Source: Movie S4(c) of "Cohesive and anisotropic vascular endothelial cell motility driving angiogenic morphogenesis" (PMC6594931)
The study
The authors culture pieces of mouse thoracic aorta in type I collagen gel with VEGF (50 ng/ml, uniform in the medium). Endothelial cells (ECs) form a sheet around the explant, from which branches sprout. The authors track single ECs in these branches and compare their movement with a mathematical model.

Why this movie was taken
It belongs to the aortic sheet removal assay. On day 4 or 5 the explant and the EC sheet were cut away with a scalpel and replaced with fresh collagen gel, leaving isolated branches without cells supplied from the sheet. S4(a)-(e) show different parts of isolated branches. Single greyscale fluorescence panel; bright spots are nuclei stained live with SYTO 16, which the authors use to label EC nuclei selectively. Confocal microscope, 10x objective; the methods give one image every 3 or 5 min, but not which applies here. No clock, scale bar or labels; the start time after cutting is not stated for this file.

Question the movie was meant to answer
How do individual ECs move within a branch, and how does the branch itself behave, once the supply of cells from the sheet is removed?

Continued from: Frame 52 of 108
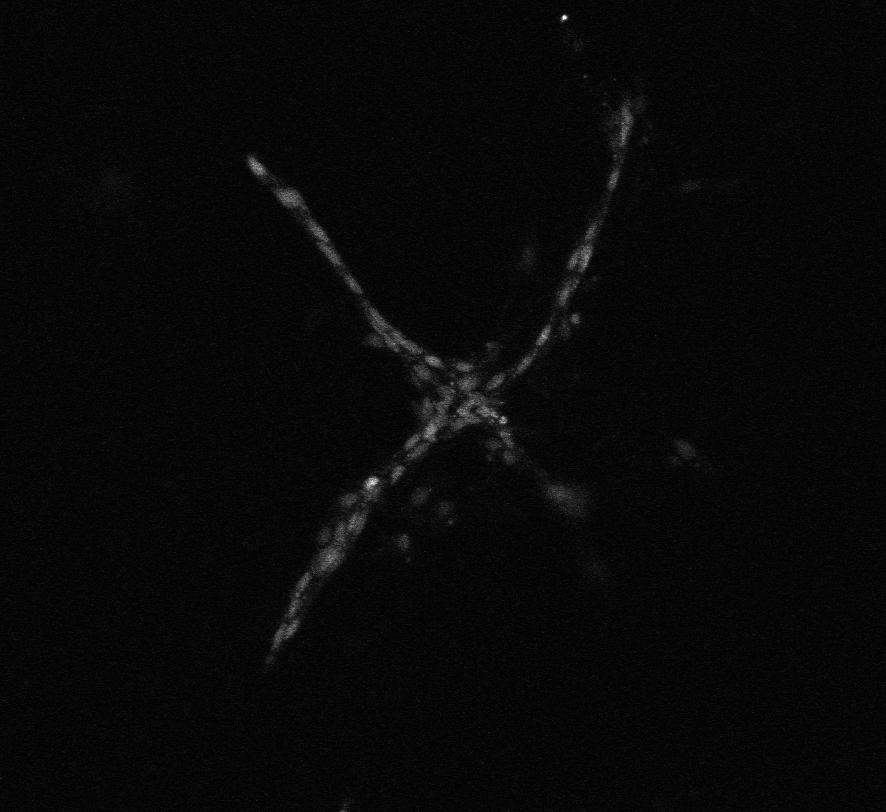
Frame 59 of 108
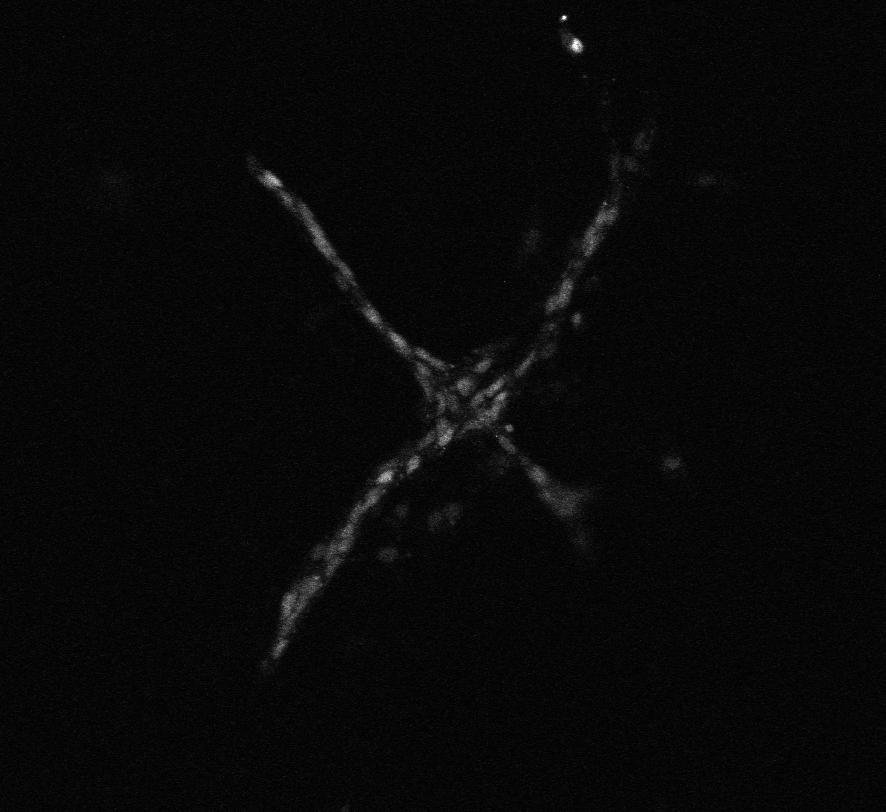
The endothelial cells withdraw the long arm while reconnecting the lower branch. The long arm's leading nuclei move steadily back toward the junction and the cord behind them thickens, so this is sustained shortening rather than a single slip. Faint rounded bodies stay near the former tip, perhaps detached cells or remnants. The arm's base briefly thins, then refills, so traffic to the central mass continues.

In the lower branch, nuclei re-enter the neck and draw it into a taut line, while the blurred body beyond its end moves back toward it; my reading of a departing cell now looks wrong. The opposite arm loses its recent gain as its leader falls back toward the followers, leaving a faint tip.

The fork's compact nucleus dims and slims, arguing further against death or division. Openings reappear between nuclei in the central mass, so that space is still rearranging. Far beyond the long arm, a stationary body brightens abruptly, possibly a dying cell condensing its chromatin, though focus could contribute.

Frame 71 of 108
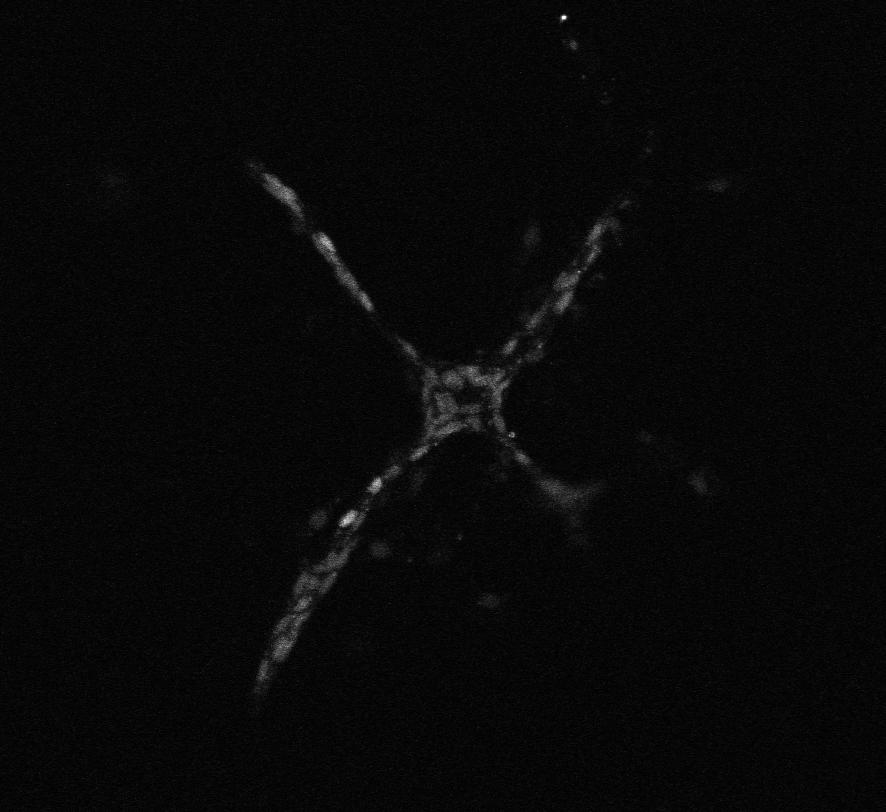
The endothelial cells now turn the central mass into a four-sided ring, with slender nuclei lined along inward-curving margins and a nucleus-poor middle. Tension from the four arms could align cells this way. Because openings here have come and gone, I would not call it a lumen.

In the opposite arm, cells exchange the lead. The bright front nucleus moves steadily back toward the junction while a dimmer one appears ahead of it, yet the tip stays put, so tip position belongs to no fixed cell. Nearer its base, one nucleus moves outward toward the returning leader while others drift junctionward, leaving a thin stretch between.

In the lower fork, a second bright nucleus arrives from the junction, lies abreast of the compact one around frames 62–63, and goes on outward ahead of it. Their small steps from frame to frame fit two cells passing in one cord, although a brief contact and rebound would look similar. The neck thins to single file, and the tip advances briefly, pauses, then advances again. The long arm keeps shortening; its base opens, then refills. The lower branch's end holds, flaring into a fork.

The distant bright body dims abruptly, consistent with a dying cell breaking up, though it may have left focus.

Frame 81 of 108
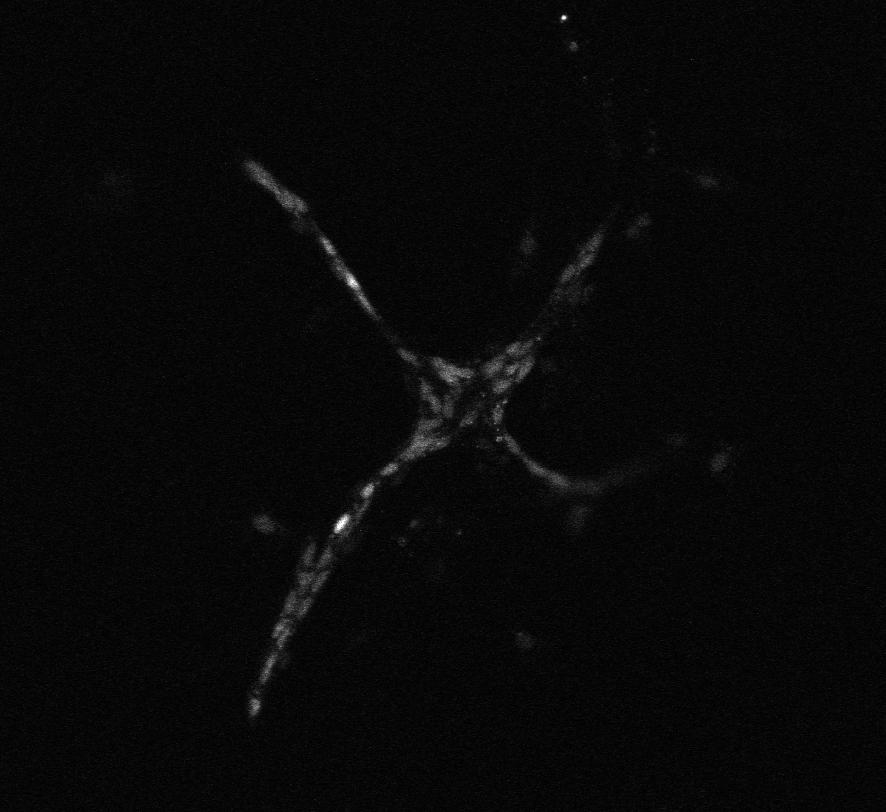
The endothelial cells of the long arm now flow back into the junction. Nuclei that lined the arm bunch two abreast at its base, stretching the middle thin, while a smaller distal group stays out and the tip soon holds, so the withdrawal is uneven. The incoming cells distort the ring: its margins break up, and a shifting nucleus-poor cleft separates them from the rest, further weakening any lumen reading.

In the opposite arm, two cells meet head-on. The former front nucleus, still returning, and a nucleus travelling out from the junction coincide around frames 74–76 and then separate, one continuing in each direction. Passing within the cord is the simplest reading, though a rebound cannot be excluded. Dimmer cells hold the tip, which edges outward with a gap behind it.

The lower fork extends by about a tenth of its length. Its front nucleus pulls ahead, then followers string out behind it. The two bright nuclei near its neck hardly move, so the gain comes from spreading near the tip.

The lower branch resolves its forked end: the sideways prong lengthens into a smooth curve, while the other fades to a separate soft body. Perhaps one protrusion held its grip and the other lost it, or a neighbouring cell had merely overlapped.

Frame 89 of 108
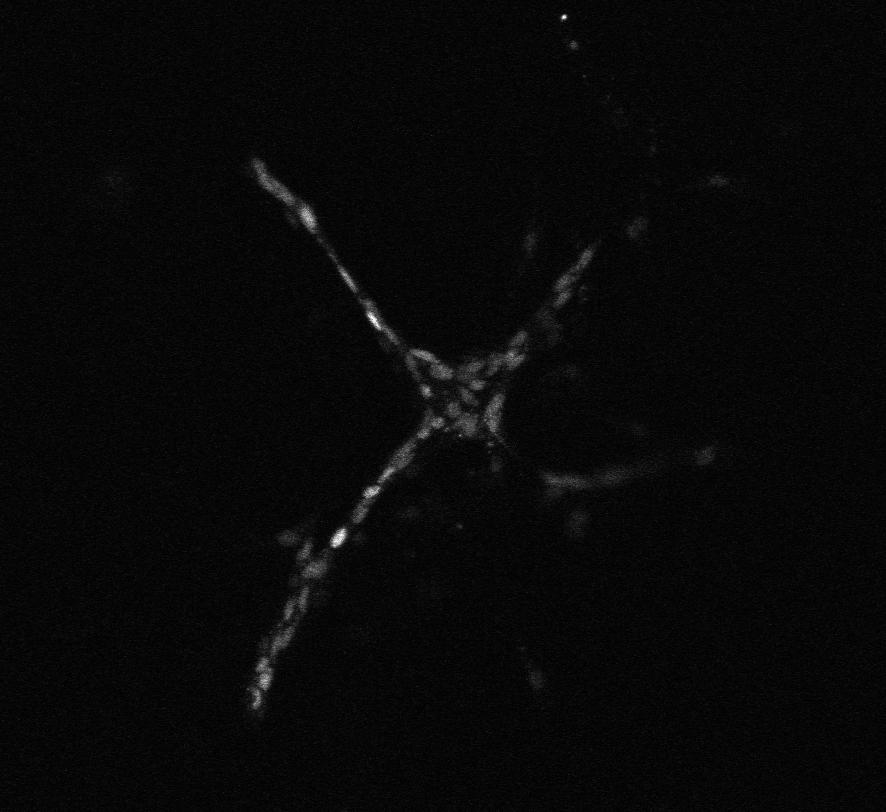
The endothelial cells of the lower branch part company: inner nuclei withdraw into the central mass early, while the outer segment stays out, lengthens as it straightens, and meets or overlaps the soft body beyond it. Only a faint thread now spans the neck. With no resupply, opposed movement could cause this, and junctional tension could stretch what remains; earlier necks refilled, so separation is unproven.

The arriving cells crowd that corner of the mass. An opening forms briefly, then rounder nuclei scatter across it, again favouring cell mixing over a stable lumen.

In the opposite arm, the former front nucleus nears the junction, stretched along a thin cord, while the nucleus it met goes the other way and joins the distal group, whose tip barely slips back. The long arm's tip retracts further, then its remaining nuclei string out, partly repopulating the base.

The lower fork stops extending: nuclei pack near its slightly receding tip. The outer of its two bright nuclei, the one that came from the junction, moves outward, then stalls. A wandering cell approaches the fork's side, but whether it attaches is unclear.

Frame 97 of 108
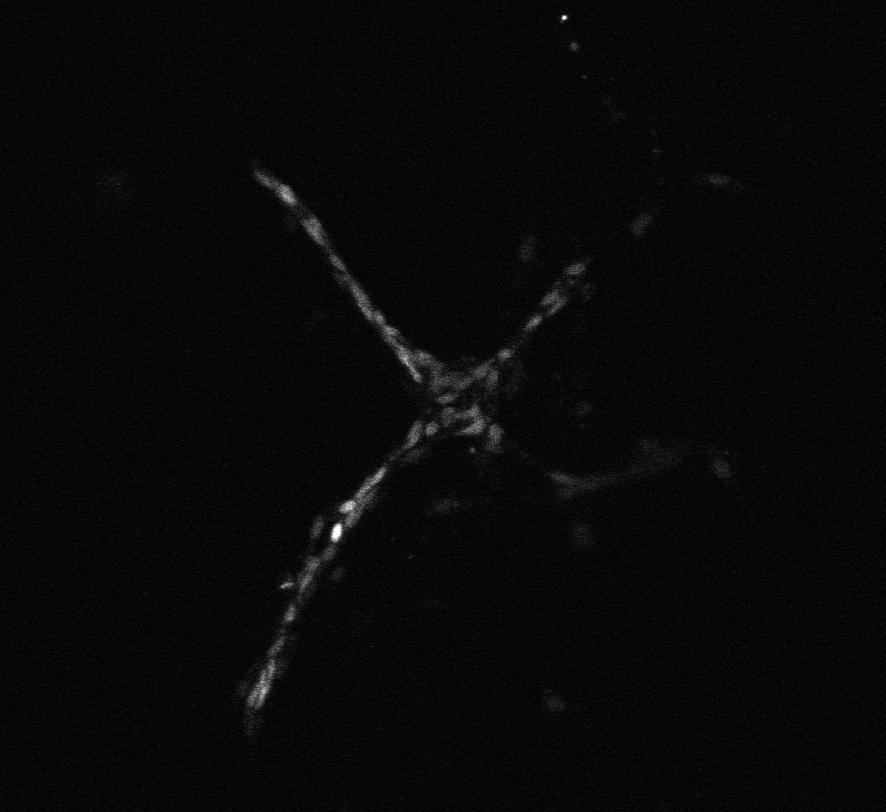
The endothelial cells of the opposite arm complete a round trip: the former front nucleus, which once led this arm, returns to the corner of the junction by about frame 97. On the way, a nucleus leaving the junction slides past it, the two lying side by side around frames 92–94, so a cord this thin still lets cells pass. Other nuclei spread along the thin stretch, making a nearly continuous file from base to tip while the tip slips back only slightly. The thinning there was again temporary spacing, and giving up the lead did not collapse the arm.

In the central mass, a nucleus-poor cleft opens between an upper band joining the two upper arms and a lower cluster. Cells aligning along the pull of those arms could produce it. The long arm's tip retracts a little, its nuclei bunching distally above a single-file base.

The lower fork's packed terminal nuclei become slender, with a faint extension beyond them, so the tip regains a little ground. The inner bright nucleus closes on the almost stationary outer one, which brightens without splitting. The wandering cell moves along the fork's flank and looks small and bright only in the last frame, without changing place; a brief change of shape fits as well as fragmentation. The lower branch's neck thread persists, although its outer segment dims, perhaps leaving focus.

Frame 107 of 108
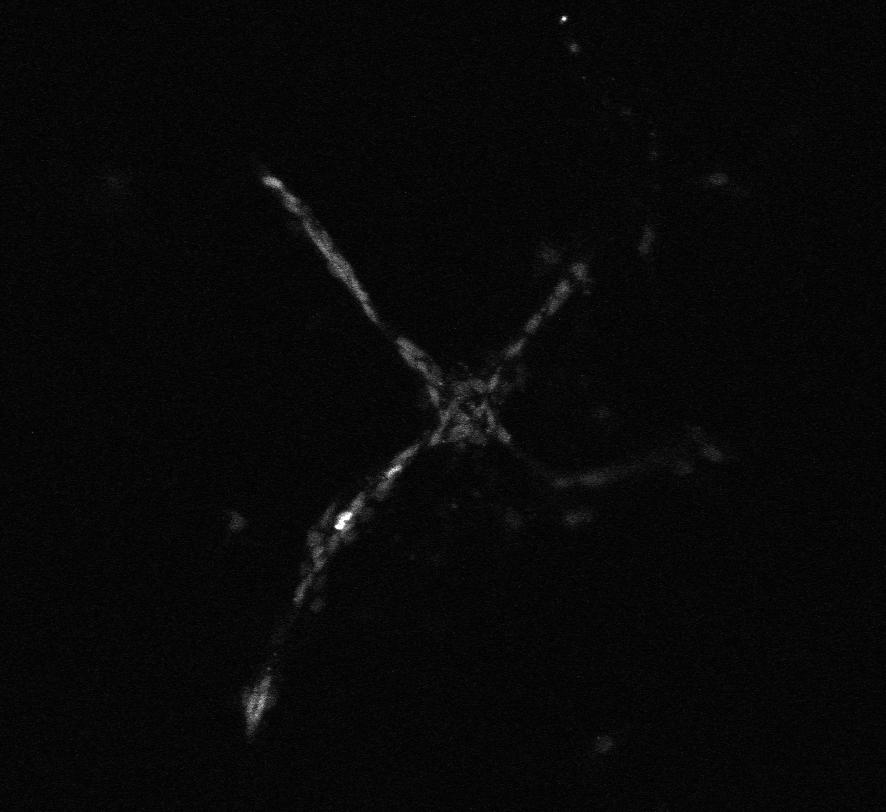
The endothelial cells of the lower fork now separate into two groups. Terminal nuclei move outward early, by about a twentieth of the fork's length, and then hold the tip, while their followers fall back and pack beside the two bright nuclei, leaving almost no nuclei between. This is opposed migration again, and whether the gap will refill is not yet seen. The two bright nuclei stay separate until about frame 105 and then close together, so the lobed outline at the end is most simply two touching or overlapping nuclei.

In the opposite arm, the lead changes again: the nucleus that came out from the junction overtakes a dimmer leader around frames 101–103 and takes the tip, even as the tip slips back slightly and the file parts near the base. The long arm's tip nearly holds while its nuclei spread into single file. The central cleft closes and its cells mix again. At the lower branch's neck, a nucleus becomes pointed toward the persisting thread, suggesting tension. Below the outer segment, a single soft cell rounds up and brightens, then elongates.

The motile cell leaves the fork's flank as an intact soft body, so its small bright phase was not fragmentation. Overall, cells keep shuttling without resupply, and the network as a whole gains no lasting length.

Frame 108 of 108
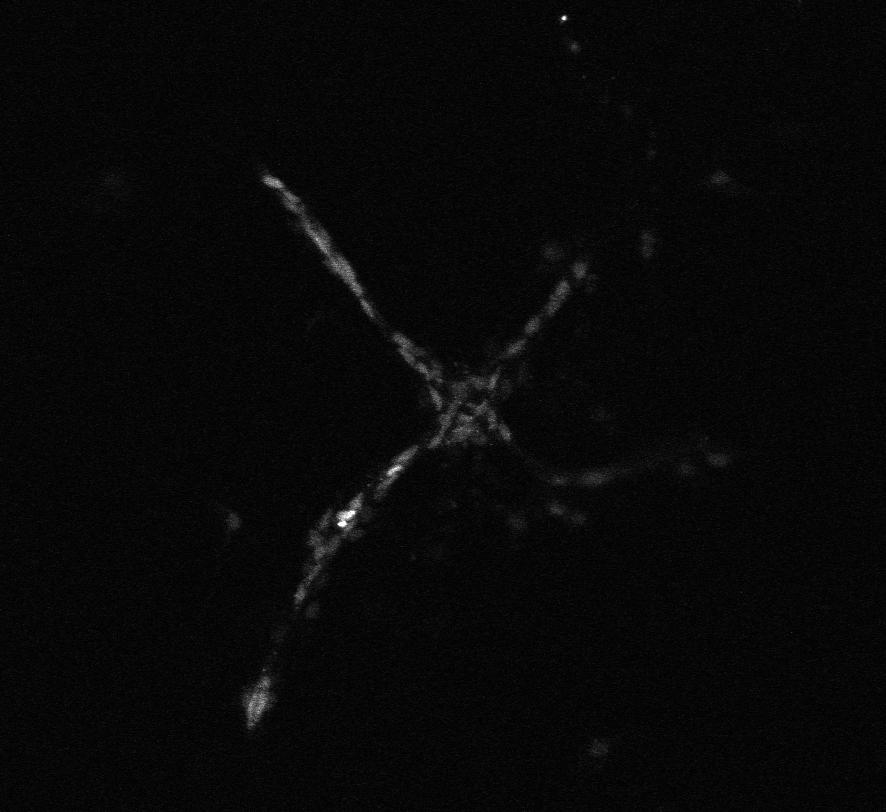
The endothelial cells change little over this single step of a few minutes, so the network ends much as it stood: four arms on a mixed central mass, with tips that hold and a lower-branch neck still spanned by only a faint thread. The lower fork's gap has not refilled, so whether its two groups rejoin stays unknown.

In the fork, the pair of bright nuclei now shows a small outer body against a larger, irregular inner one. Because the two were separate nuclei only a few frames earlier, overlap as they slide along each other explains this outline; nothing here shows one nucleus fragmenting or dividing.

Beside the lower branch, the single soft cell that had rounded up and then elongated now appears as two bodies. That sequence suggests division, but this cell lies outside the cord and may not be endothelial, and the movie stops before the two can be seen to separate and spread. Redistribution of existing cells therefore remains the best-supported account of this network.

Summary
Endothelial cells in an isolated branch network move both ways along shared cords, so advance in one place is paid for by thinning elsewhere. At 3 or 5 min per image, the movie lasts about 5.4 or 8.9 h. By frame 23 (1.1–1.8 h), the central cells had drawn together and the curved fork straightened, probably under tension. By frame 30 (1.5–2.4 h), the short arm had been absorbed into the junction; the fork's side clump merged into one cord. The long arm's base thinned, then refilled by frame 52 (2.6–4.3 h). From about frame 51 (2.5–4.2 h), that arm withdrew, ending at about half its reach. The opposite arm gained about 12% in reach and the fork about 20%, the fork mostly after frame 66. The lower branch's dim outer segment also lengthened after frame 70 while its neck thinned to a thread. The network as a whole gained no lasting length. One cell at the junction probably died by fragmentation (frames 44–50). No endothelial division was clear; two cells outside the cords may have divided (frames 6–7, 105–108).

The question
Largely answered for cell movement. Cells keep moving both ways without the sheet, stretching into file, bunching, reversing and apparently passing one another; forward, backward and stopping movement is also known in branches generally [PMC12304211]. In the opposite arm, the leader of frame 52 returned to the junction by about frame 97, while a nucleus that left the junction around frame 44 crossed it (74–76) and held the tip by frame 103. The branches respond unequally: one arm was resorbed, one retracted, others gained. Thinned stretches often refilled, but the lower branch's neck and the fork's late gap stayed unresolved (89–108). This fits elongation limited by supply. The study's branch still fed by its sheet (Movie S1) fills with outward-moving cells and lengthens, and another isolated network (S4(a)) mostly keeps its outline, but these are not matched controls. Surgery, tension or dye could also contribute. Nuclei alone cannot show junctions, lumens or true breaks.

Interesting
The network simplifies into four arms as the short arm and fork segment merge into neighbours. In retinal vessels, too, regression runs mainly by cell migration, about 95% of regressing segments showing no apoptosis [PMC4401640]. Contractile tension may add to it here; the geometry is clear, the cause only moderately supported. Laser-cutting one arm and measuring recoil, or inhibiting myosin with blebbistatin, would test it.

The long arm retracts, stalls (frames 30–50), then withdraws persistently, leaving small bodies along its former path. A stationary body where its tip once stood flares from frame 53 to 62, perhaps a dying cell left behind. I am confident of the withdrawal, less so of the cause. Membrane and matrix-sleeve labels with collagen reflection imaging could show whether grip was lost.

Two bright nuclei in the fork met at 62–63, apparently passed, and met again at 106–108, where their overlap looks lobed. Like the opposite arm's crossing, this could be passing or rebound. Mosaic nuclear colours would decide, and a histone and caspase reporter would settle the possible divisions and deaths.

